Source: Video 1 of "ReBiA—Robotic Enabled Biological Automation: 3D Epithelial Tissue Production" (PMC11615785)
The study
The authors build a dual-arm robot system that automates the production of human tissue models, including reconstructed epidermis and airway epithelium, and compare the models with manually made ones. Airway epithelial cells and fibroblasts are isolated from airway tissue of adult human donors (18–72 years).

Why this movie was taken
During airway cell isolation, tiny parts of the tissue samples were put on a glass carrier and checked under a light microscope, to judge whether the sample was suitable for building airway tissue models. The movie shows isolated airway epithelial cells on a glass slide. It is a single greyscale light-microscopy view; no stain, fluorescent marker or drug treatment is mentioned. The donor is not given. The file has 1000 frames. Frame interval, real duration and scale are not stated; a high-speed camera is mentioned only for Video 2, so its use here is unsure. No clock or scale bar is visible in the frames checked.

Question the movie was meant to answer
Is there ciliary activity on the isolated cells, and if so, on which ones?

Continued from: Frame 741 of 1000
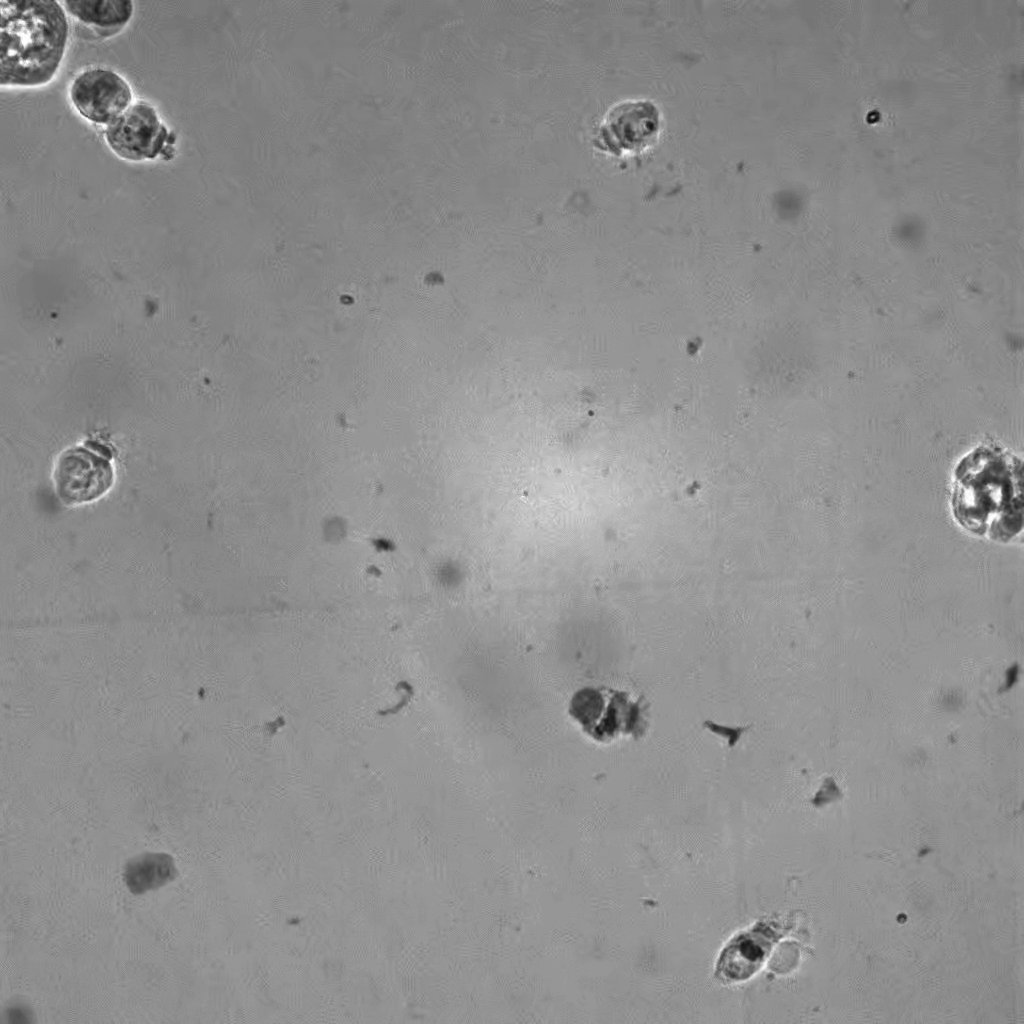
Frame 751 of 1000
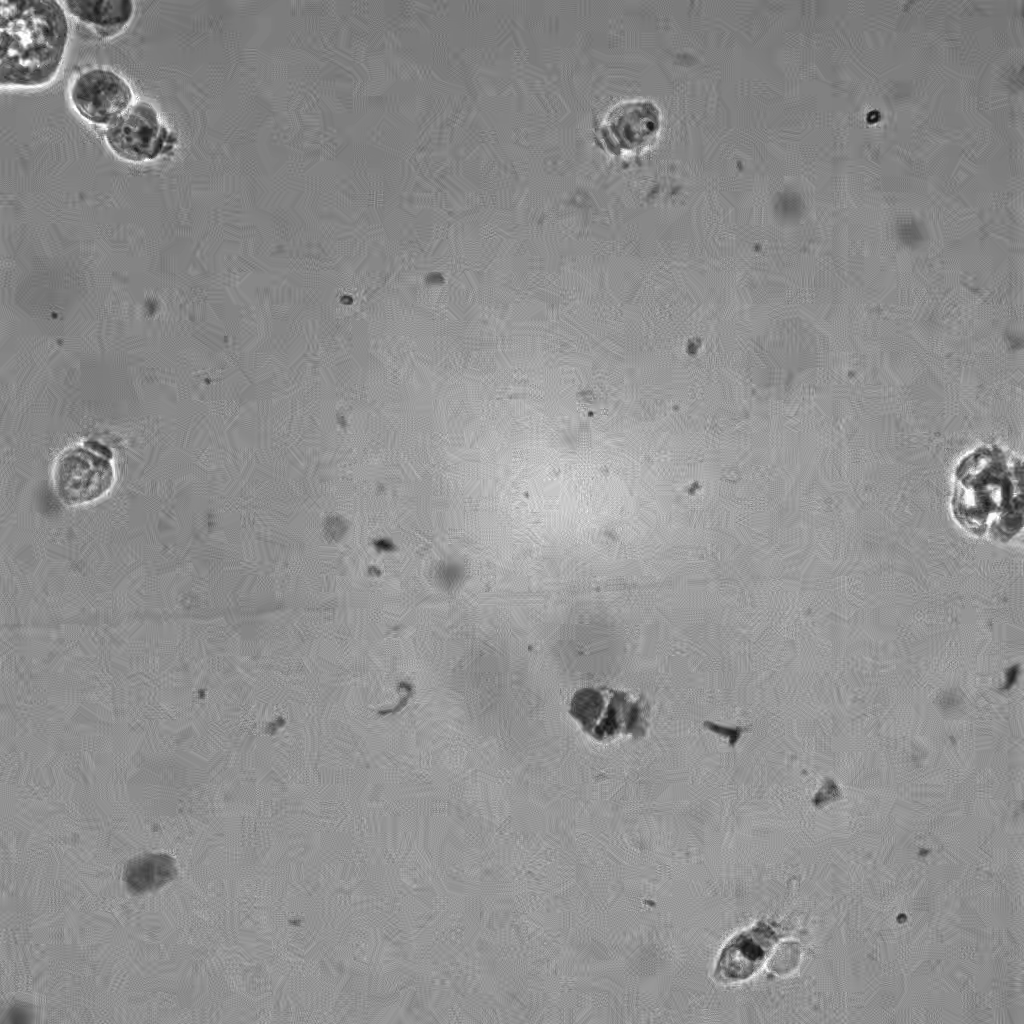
The cells do little that can be resolved over this short interval, and coarser compression in the current frame limits what fine texture can show. The inner cell of the pair moves too little to judge, about what its usual slow pace would give in so few frames. This is therefore not evidence of a pause, nor that the cilia have stopped.

The outer cell keeps its round dark inclusions and the pale line beneath its dark apical cap, so these are probably real parts of a polarised cell. The wisps in the notch between the partners dissolve into grain like that of the empty background, so they cannot be judged from this frame.

The oval cell's cilia look fainter and more spread above a steady apical band, compatible with beating but weak evidence alone. The upper midline cell and the dark cluster show no clear stroke.

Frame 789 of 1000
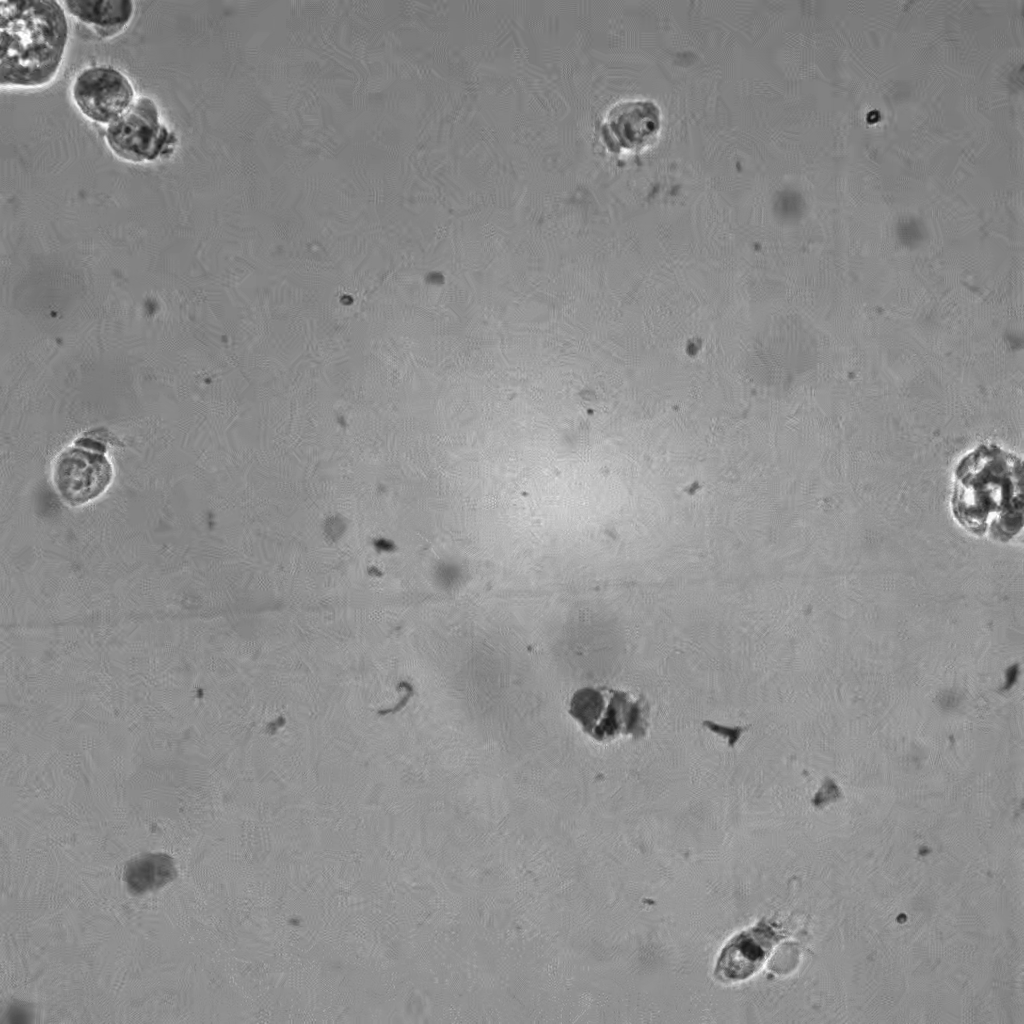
The oval cell is still beating. Its cilia shift between spread wisps and a compact tuft leaning to one side, about half a beat, and end as a curved sweep arching over the dark apical band. The band and body pivot only slightly and nearby specks stay fixed, so bending of many axonemes in a similar direction explains this better than drift.

The inner cell of the pair turns a little farther the same way, and short spikes show on its free margin. The outer cell, its tuft regrouping into clumps, stays almost in place. A smooth lobe on the outer cell beside the junction now stands farther out, set off by a pale line from the granular interior. Its even, organelle-poor look suggests a bleb, but one of the dark inclusions has also faded, so a small roll or focus change may simply expose it more. A small grey tag is visible in the notch between the partners, probably a mucus or membrane strand.

The dark cluster still shows no clear stroke.

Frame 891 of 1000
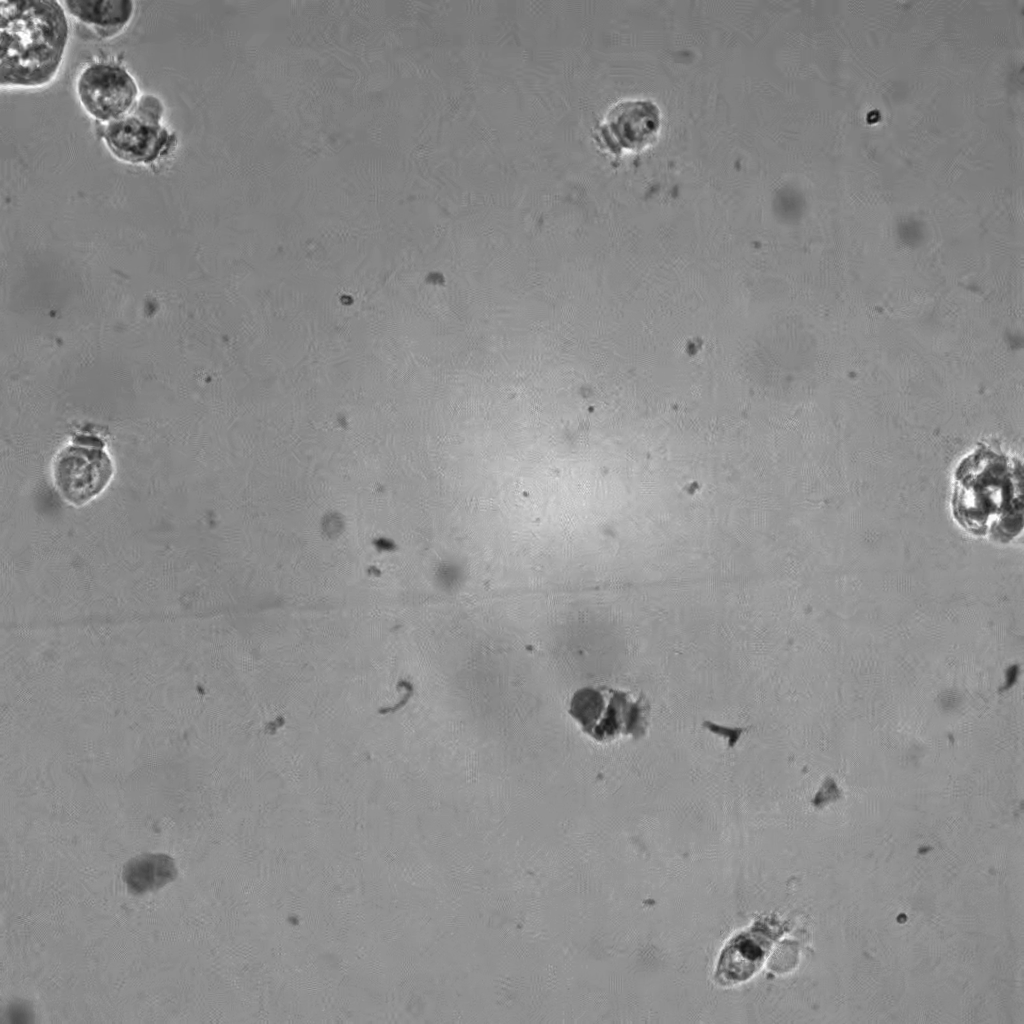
The inner cell of the pair now shows its cilia. The short, fine projections on its free margin become distinct spikes that change from frame to frame about every 23 frames, so it is probably a beating multiciliated cell whose fringe has rolled into focus as it turns farther round its partner.

The outer cell is probably bulging at its side beside the junction. Its smooth lobe now projects as a rounded knob, set off from the granular body by a notch. An organelle-poor bulge favours a bleb, where pressure pushes membrane out over weakened cortex, as is common in stressed, detached cells. The body also looks broader and flatter, so a roll may be exposing the lobe. Wisps now reach below the outer cell's tuft, suggesting redirected cilia, and a dark tag sits in the notch between the partners.

The oval cell's cilia leave their curved sweep, fan upright and regroup into short clumps as its apical band levels slightly, about one and a half beats. The dark cluster still shows no clear stroke.

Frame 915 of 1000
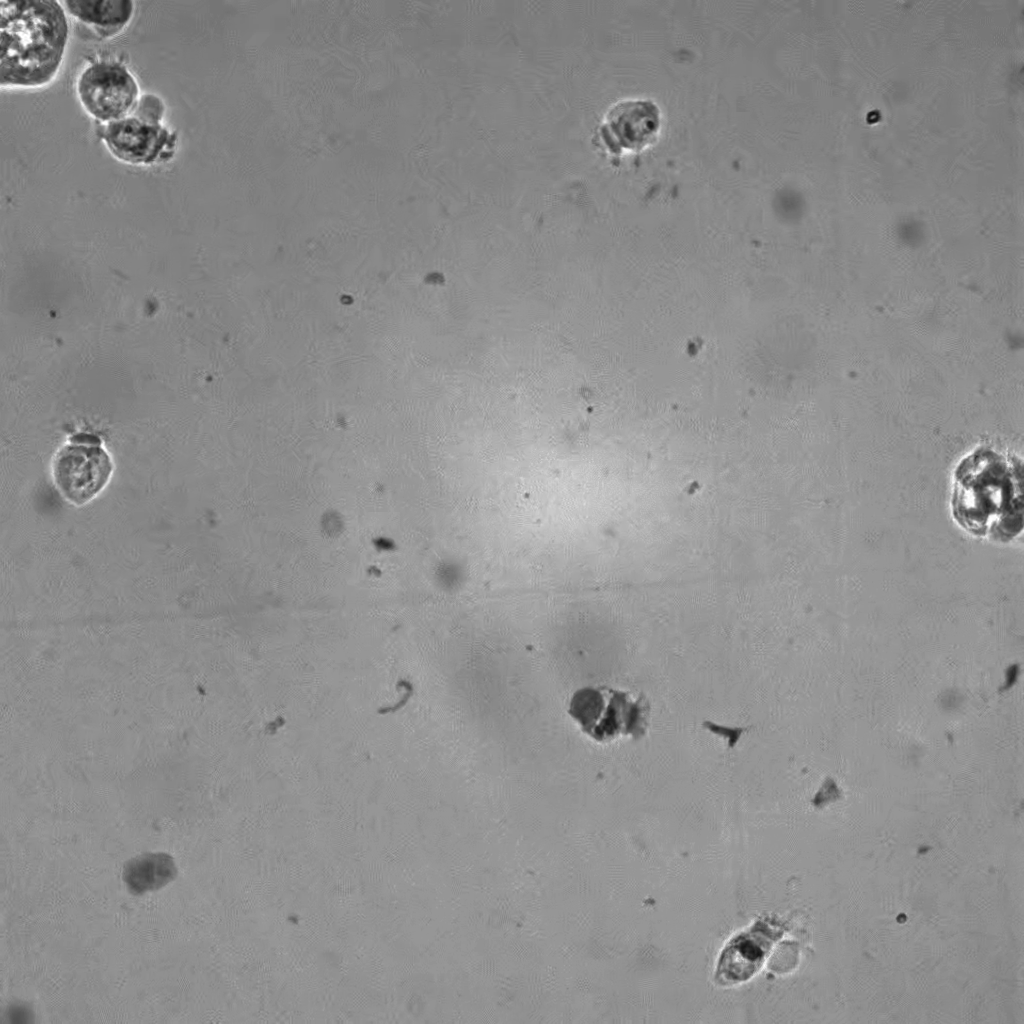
The inner cell of the pair looks clearly multiciliated. Its far margin, facing away from its partner, still carries short, fine projections, now spread as separate spikes, and the dark zone beneath them looks more band-like. That resembles the oval cell's apical pole. Only about one of its quick beats fits into this interval, so the change in the spikes is modest. Cilia on both partners could share in moving the pair, which shifts only a little here.

The outer cell's low wisps disappear while its tuft holds dark clumps to the side, consistent with redirected cilia. Its smooth knob persists but does not clearly grow, so a stalled bleb or a lobe exposed by rolling both fit.

The oval cell's cilia open from clumps into an upright fan above a steady apical band, and the upper midline cell's fringe now reaches farther below its body. Both fit continued axonemal bending. The dark cluster keeps its projections with no clear stroke.

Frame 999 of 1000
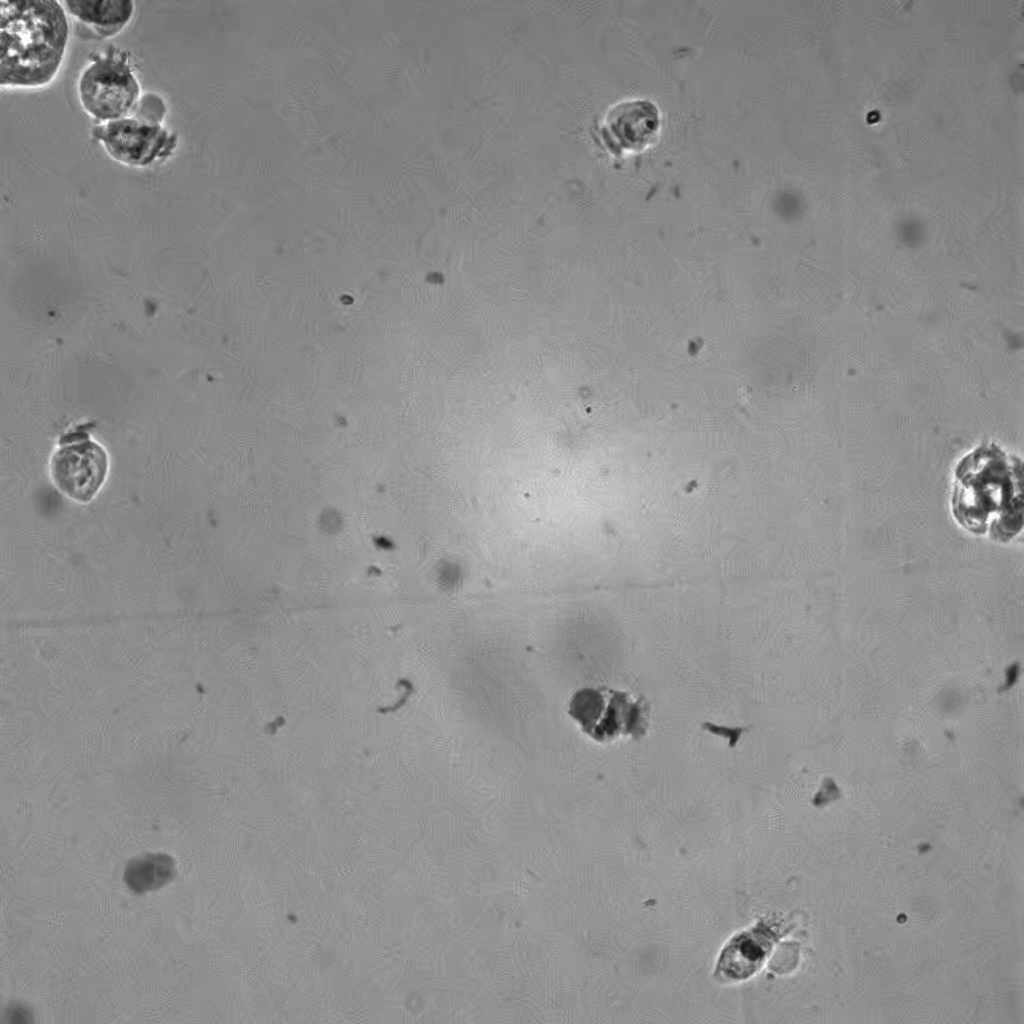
The oval cell is still beating at the end of the movie. Its cilia fan, lean, fan again and finish as a compact brush swept to one side, about one beat. Late in the interval its apical band tilts and its body shifts slightly while nearby specks stay put, suggesting recoil from its own cilia.

The inner cell of the pair now carries a clear tuft above a sharper dark band, and the spikes regroup from frame to frame about every 23 frames, so it is a beating multiciliated cell. Its turn round the outer cell slows, though its cilia have not stopped. The outer cell's tuft still regroups, and its smooth knob looks rounder, as a bleb under internal pressure would. The notch tag persists as a rounded nub.

Ciliary activity is therefore clear on the oval cell, both partners of the pair and the upper midline cell. It is probable on the edge and elongated cells. The dark cluster keeps its projections without a stroke, so its cilia are probably arrested. Rhythms can be counted in frames but not in beats per second.

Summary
Dissociated human airway cells kept the machinery for moving mucus: motile cilia bent by ATP-powered dynein and anchored in apical cytoplasm. Each beating cell keeps its own rhythm. A full cycle takes about 23 frames on the pair's inner cell, 74 on the oval cell, 100 on the pair's outer cell and 124 on the upper midline cell. None clearly runs down from 1 to 999.

With no tissue to hold it, a beating cell can turn itself. The oval cell's ciliated pole swung about 150° while its body stayed near one spot. In the opposite sense, the inner cell of the pair swung about 60° round its partner, most clearly at 247, 561, 741 and 999. The pair did not turn as one rigid body: the outer cell's tuft kept facing much the same way, while the inner cell rolled. Its cilia, first only faint wisps on the side facing the oval cell, came round to the far margin and showed as a clear tuft by 999. The outer cell's clear crescent broadened and merged with the body between 561 and 699, and a smooth knob beside the junction stood out by 891.

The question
Yes. Ciliary activity is clear on the oval cell, both cells of the pair and the upper midline cell, where tufts move rhythmically. It is probable on the edge cell, whose rhythm is mixed, and on the elongated cell, whose fringe changes slowly, roughly every 240 frames; that is close to the video's 250-frame compression cycle, so its rate is unsafe. The dark cluster has a fringe, but it moves no more than its own body does, so its cilia are probably arrested.

The movie answers which cells beat, but not how fast in beats per second, because it has no clock. Many unattached particles drift slowly in the direction the cells creep, so flow may explain part of that creep; opposite turning favours ciliary thrust, but uneven flow could contribute.

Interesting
1. The rhythms differ about fivefold between cells in the same fluid, so each cell probably sets its own pace through its ATP, calcium or damage. If the inner cell beat near the roughly 12 Hz reported in human trachea (PMC7468155), the others would beat at only 2 to 4 Hz. That scale is a guess. Test: record with a known frame rate at controlled temperature, with a viability dye.

2. The oval cell and the pair turn slowly in opposite senses while glass-bound specks stay put. In nasal explant spheroids, beating cilia spin the whole spheroid (PMC5364668), and the same may happen here to single cells. Moderately sure. Test: tracer beads, then reversible dynein inhibition; rotation should stop with beating.

3. The inner cell looked unciliated in single frames for most of the movie, yet its rhythm was present from the start, so judging still images may undercount ciliated cells. Fairly sure, because the early wisps and the late tuft share one rhythm. The dark cluster is the reverse: cilia without beating. Test: map rhythm per cell, then stain acetylated tubulin in the same cells.

4. The outer cell's crescent and later knob may be blebs at a weakened cortex on a cell whose cilia still work. Low to moderate confidence, because rolling could expose a fixed lobe. Test: three-dimensional membrane and actin imaging with myosin II inhibition.

